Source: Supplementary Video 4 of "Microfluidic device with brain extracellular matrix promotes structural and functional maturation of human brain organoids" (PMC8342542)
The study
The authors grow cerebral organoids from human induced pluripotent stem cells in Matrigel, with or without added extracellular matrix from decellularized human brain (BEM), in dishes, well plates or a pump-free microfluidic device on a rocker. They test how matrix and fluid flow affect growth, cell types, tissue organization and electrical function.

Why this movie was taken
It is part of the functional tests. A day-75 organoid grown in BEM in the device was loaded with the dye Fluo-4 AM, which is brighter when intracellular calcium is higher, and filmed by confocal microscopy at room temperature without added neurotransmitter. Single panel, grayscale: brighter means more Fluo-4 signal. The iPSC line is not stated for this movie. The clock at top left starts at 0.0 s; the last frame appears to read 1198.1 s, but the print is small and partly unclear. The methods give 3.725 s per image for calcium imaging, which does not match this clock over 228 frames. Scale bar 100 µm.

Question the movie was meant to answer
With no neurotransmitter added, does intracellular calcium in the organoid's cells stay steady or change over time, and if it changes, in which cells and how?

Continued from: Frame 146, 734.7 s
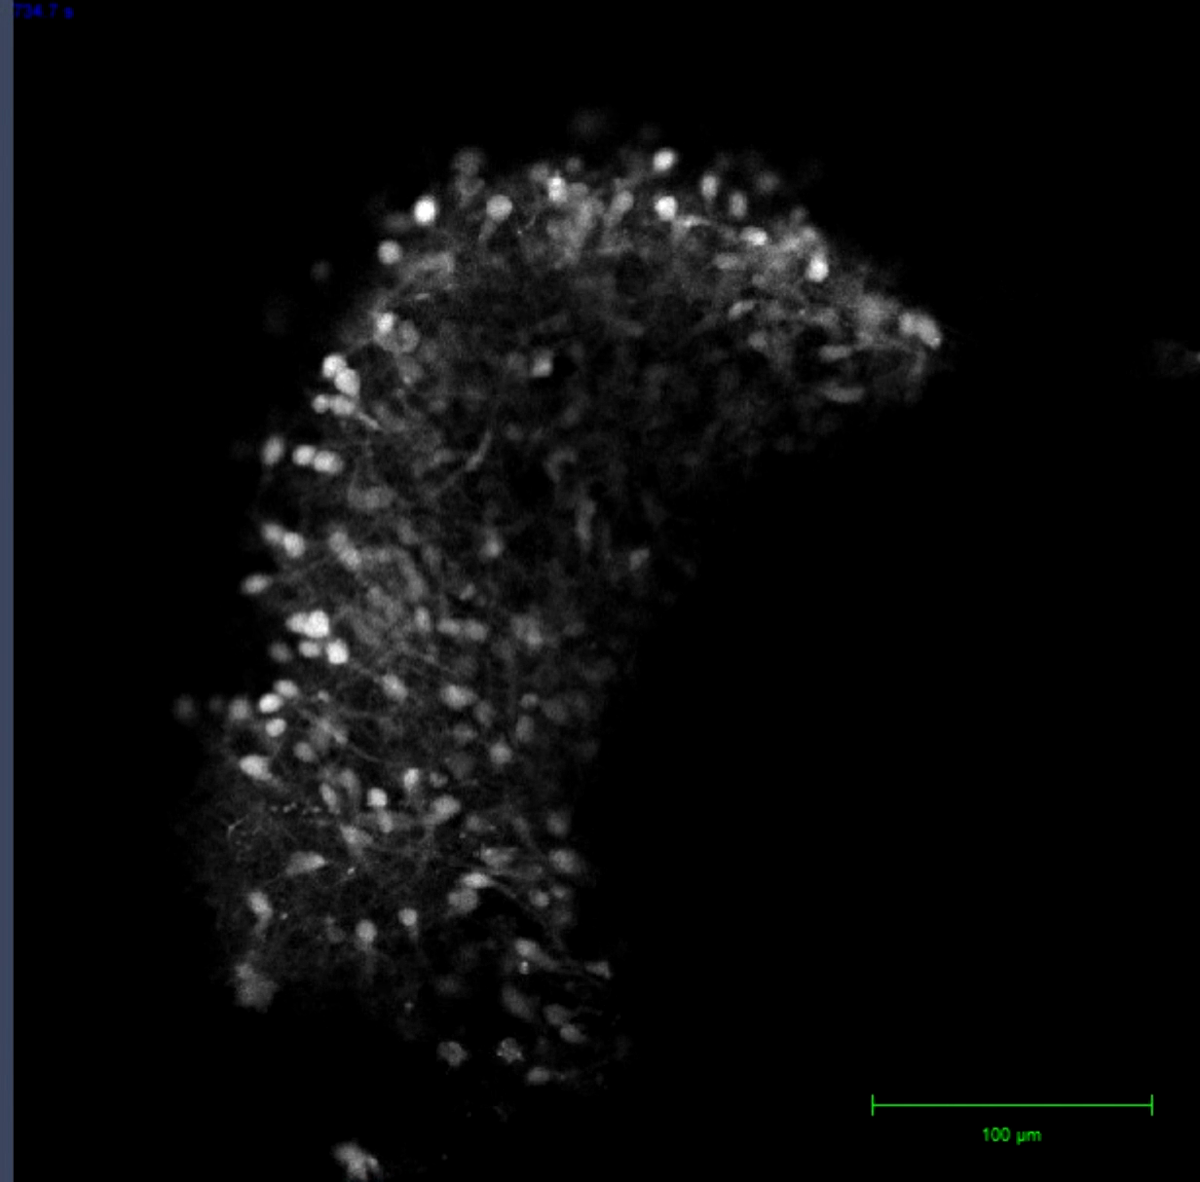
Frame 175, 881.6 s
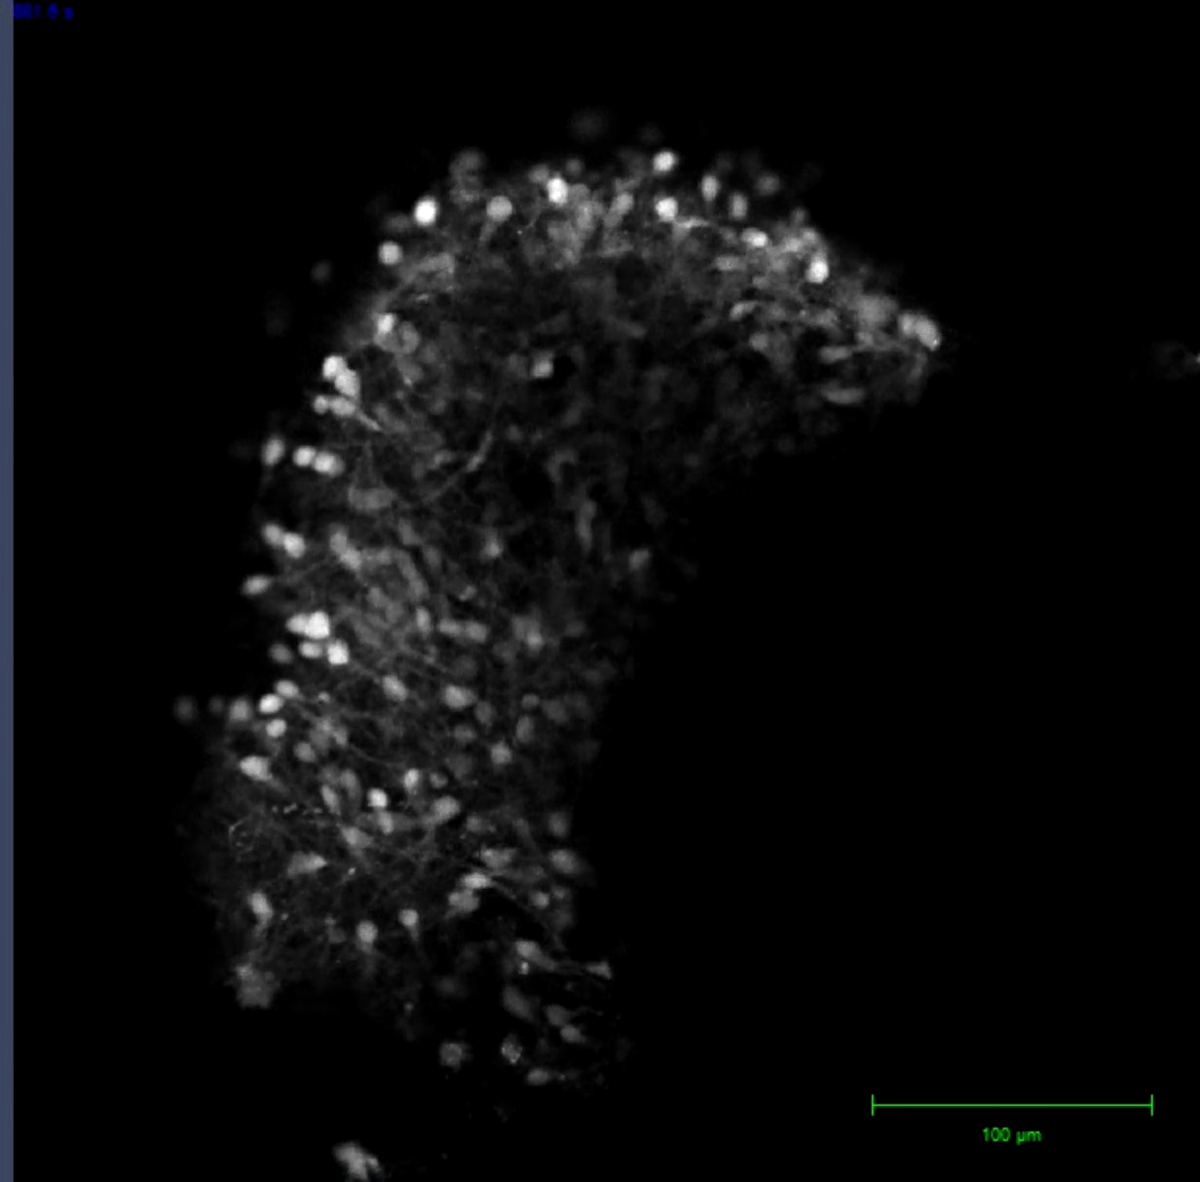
The cells are close to quiet again, nearly fifteen minutes in. The neuron-like soma that fired twice stays at baseline, and no signal passes between neighbours. The only candidate event is weak: one round cell low in the tissue brightens by about 6–8% between roughly 811 and 836 s and returns. It may be a small calcium rise, though an increase this size is near what noise and focus allow. Single cells firing minutes apart, with long silences, would suit an immature network in which few cells are active at once.

Rim cells gain another 2% or so and interior cells lose about as much, with no sequence from cell to cell, which again fits a slowly changing focus, with or without dye loss.

The granular cell near the lower end keeps redistributing its bright spots, while its total signal no longer falls. The cell beside it changes outline as well. Beside the lower outer edge, a thin bent strand with a loop of roughly 10 µm under it keeps its form; its bend stays bright while the rest is faint. It could be a neurite or glial process, but without a visible parent soma I cannot tell.

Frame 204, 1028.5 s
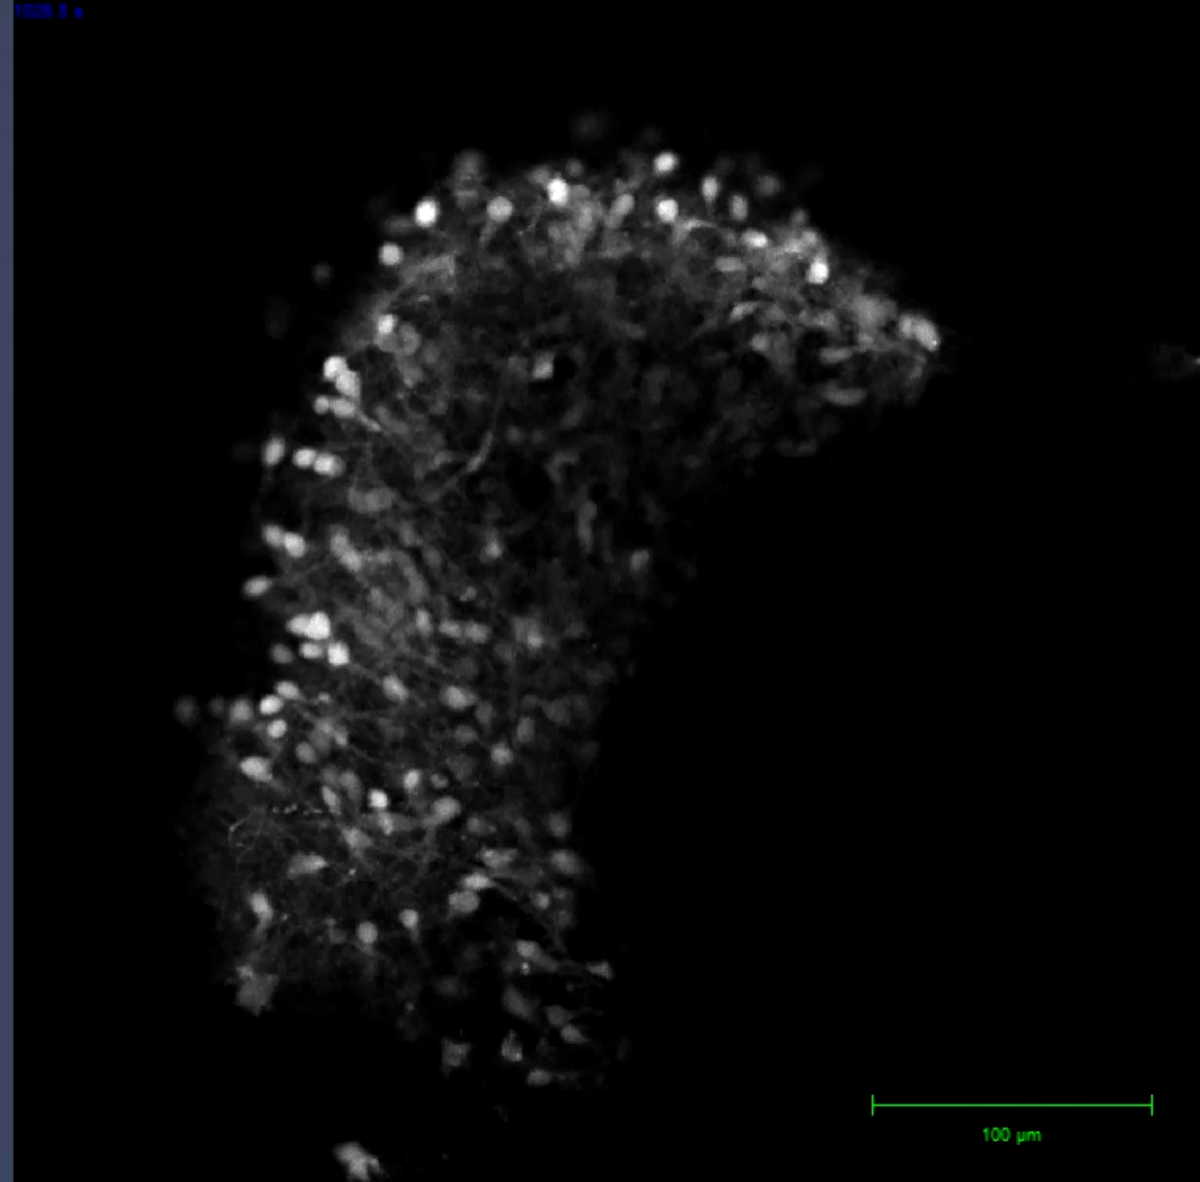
Activity in the tissue picks up, with four separate cells raising their calcium. The neuron-like soma just inside the convex rim fires a third time at 937–942 s, by about 20%, again with its process. A dim, wedge-shaped soma in the lower tissue then gives the largest somatic flare so far: it climbs by half from 968 to 983 s and is back at baseline by about 998 s, while cells around it stay level. A bright rim cell rises by about 10% at roughly 973–1008 s. At the concave margin near the narrow tip, a faint small cell brightens severalfold over about 25 s from 948 s and remains bright at the end, beside an almost unchanged neighbour.

These cells lie about 100 µm or more apart and the cells between them do not brighten, so this looks like independent events rather than a travelling wave. Their time courses differ. A rise within two images suggests firing with calcium entry through voltage-gated channels, whereas a plateau of nearly a minute or more points toward store release or a sustained depolarization. Spontaneous transients lasting up to about 200 s are known in both neurons and astrocytes of striatal slices (PMC3893197), so duration alone does not identify the cell.

Near the lower end, the granular cell puts out a short projection and its neighbour becomes more angular. They could be living cells remodelling their actin-rich edge, though blebbing or rotation could look the same.

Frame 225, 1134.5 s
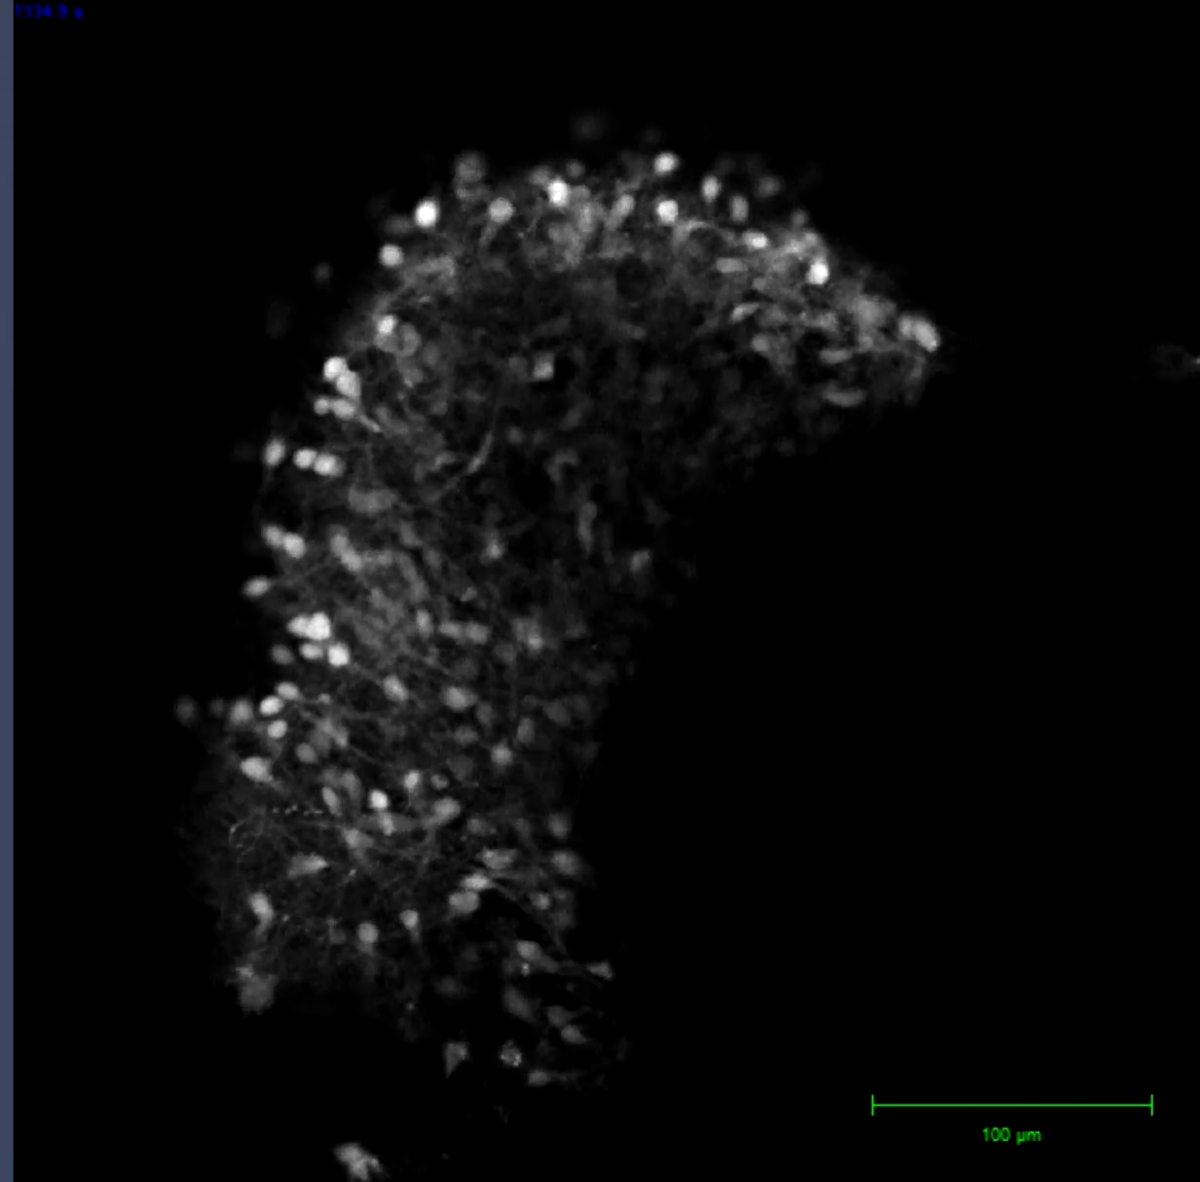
The cell at the concave margin brings its calcium back down: after staying bright for more than a minute and a half, it fades within about 20–30 s to its faint starting level by roughly 1089 s, in the same place. It recovers fully beside steady neighbours, so a prolonged calcium rise is more likely than dye loss, though a cell passing through the optical plane is hard to exclude. Sustained entry or store release, then uptake and extrusion, would produce such a plateau.

Two smaller events occur elsewhere. A bright rim cell steps up by about 8% from roughly 1044 to 1064 s, and the soma that has fired three times shows a fourth, weaker rise of about 8% near 1100 s. Neither spreads. Other rim cells stay level, and interior cells dim only about 2% further.

The two angular cells near the lower end reshape again. The granular one draws in its projection and becomes rounder and speckled; the other loses its star-like outline and becomes a wedge with one tapering end. Both stay close to their earlier positions beside nearly still neighbours. Such reversible change argues against one-way fragmentation. It fits living cells extending and retracting actin-driven protrusions, although blebbing or turning in place could look similar. Their identity is unknown.

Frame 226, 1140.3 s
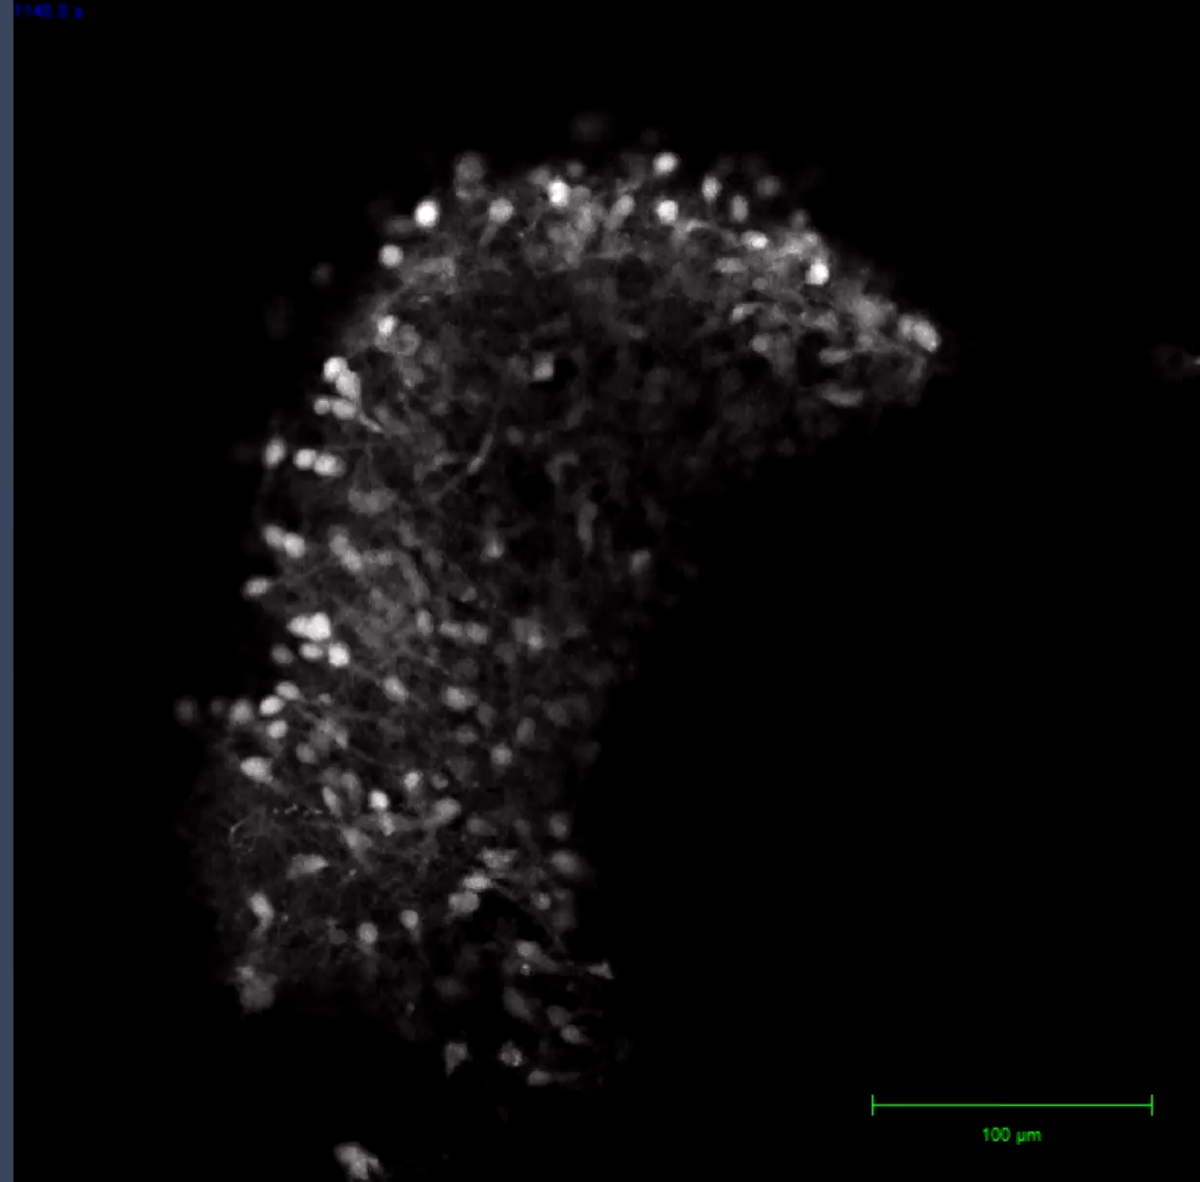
The cells keep their calcium at the same level across this single image step of about 5 s. No soma brightens or fades on its own, and the bright rim cells, the teardrop-shaped cells and the isolated bright cell under the arch keep their positions and relative brightness. Pumps and exchangers are probably still balancing leak, though a spike response lasting under a second could fall between images.

The dim cells and neuropil under the arch do look slightly darker and more finely textured, but this appears across many cells at once while bright somata stay level. So abrupt and patternless a shift is more likely a video-compression refresh than calcium leaving many cells together. The slow dimming of the interior seen earlier went on gradually over many minutes, so a refresh like this one does not explain it.

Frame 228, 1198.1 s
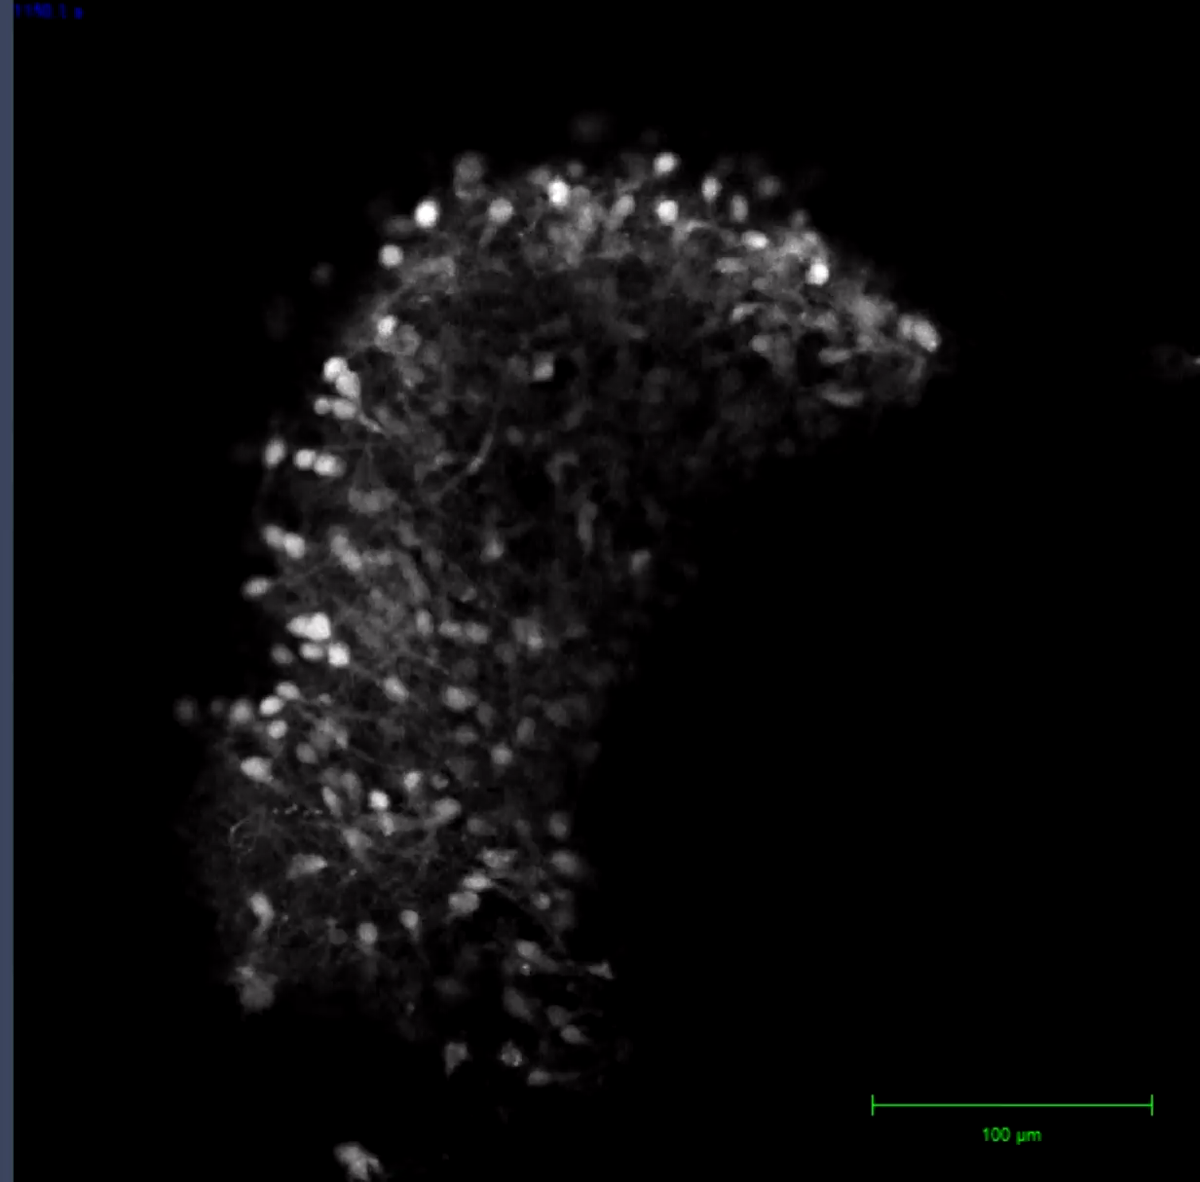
The cells hold their calcium near baseline over these last two images, about 10 s. No soma brightens or dims on its own, no signal passes between neighbours, and the two changeable cells near the lower end keep essentially the same form. The clock has advanced by about 5.07 s per image, which puts the end near 1150 s; the faint print is easily misread as 1198.1 s.

Over about nineteen minutes, then, the organoid without added transmitter is sparsely active. One neuron-like cell fires three clear transients and a weaker fourth, at irregular gaps of about 160–470 s, with its process brightening alongside the soma in the clear ones. A few other cells each give one event, lasting from about 10 s to two minutes. I see no network burst and no travelling wave, so these cells probably act on their own or in links too few to see here. Most somata stay at rest, with pumps and exchangers probably balancing leak. Brief spikes would fall between images, so the true number of active cells could be higher.

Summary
Cells of this day-75 organoid should keep cytosolic calcium low by pumping it outward and into the endoplasmic reticulum, while excitation or store release raises it. From 0 to about 1150 s, most cells stay near a steady Fluo-4 signal, but a few flare and recover on their own. A neuron-like soma just inside the convex rim fires at about 76, 471 and 942 s, by 20–26%, with its process, and weakly near 1100 s. A wedge-shaped soma in the lower tissue rises by half at 968–998 s. An elongated cell or pair flares near 583 s, a cell at the concave margin stays bright from about 950 to 1085 s, and three rim cells show 8–11% rises near 608, 990 and 1055 s. No wave or network burst is seen.

Behind these events, the signal drifts slowly. Somata within 15 µm of the convex rim gain about 11% (median), while those deepest inside lose about 16%. The arch moves by nearly 4 µm and the lower part by about 2.4 µm, so changing focus probably explains much of this, with some dye loss. A compact spot near the narrow tip fades from 330 s to about 600 s.

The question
Without added neurotransmitter, intracellular calcium changes over time in a small minority of cells, while most hold steady. Fewer than one in thirty of about 340 bright spots measured show a clear rise and recovery. Events are separate in time or space, rise within one to five images, and last from about 10 s to two minutes (compare 56 with 76 s, 947 with 983 and 998 s, and 1028 with 1089 s). They are visible in single somata whose neighbours do not change, without a shift in the tissue, so they are unlikely to be focus effects. The margin cell is less certain.

The movie does not show what drives them. The fast rises with a lit process fit neuronal firing; the long plateau could be store release in a neuron, progenitor or glial cell. Fluo-4 can itself provoke spikes of 10–100 s in brain slices (PMC2835761), so some events might be caused by the dye. At 5 s per image, brief spikes are missed. Tetrodotoxin, store depletion, a genetically encoded indicator and faster imaging would separate these.

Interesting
One cell fires repeatedly, and in its clear transients calcium rises in soma and process together, followed for about 40 µm in the second. I am confident of the events and fairly confident it is a neuron. Filling this cell, or staining for MAP2 after imaging, would test that.

Two cells at the lower end change outline repeatedly, from rounded or lobed to angular or wedge-shaped, and one extends and withdraws a projection between about 850 and 1134 s. A larger patchy body on the upper rim also rearranges throughout. They could be motile cells, perhaps microglia-like, since microglia can arise in some cerebral organoids (PMC6177485), or blebbing or rotating cells. The shape change is certain, the identity unknown. Live actin and death markers, then IBA1 staining, would test this.

The small cell at the concave margin stays bright for about two minutes and then returns to its faint starting level. It could be a plateau of calcium or a cell crossing the focal plane. Z-stacks with a calcium-insensitive dye would decide.

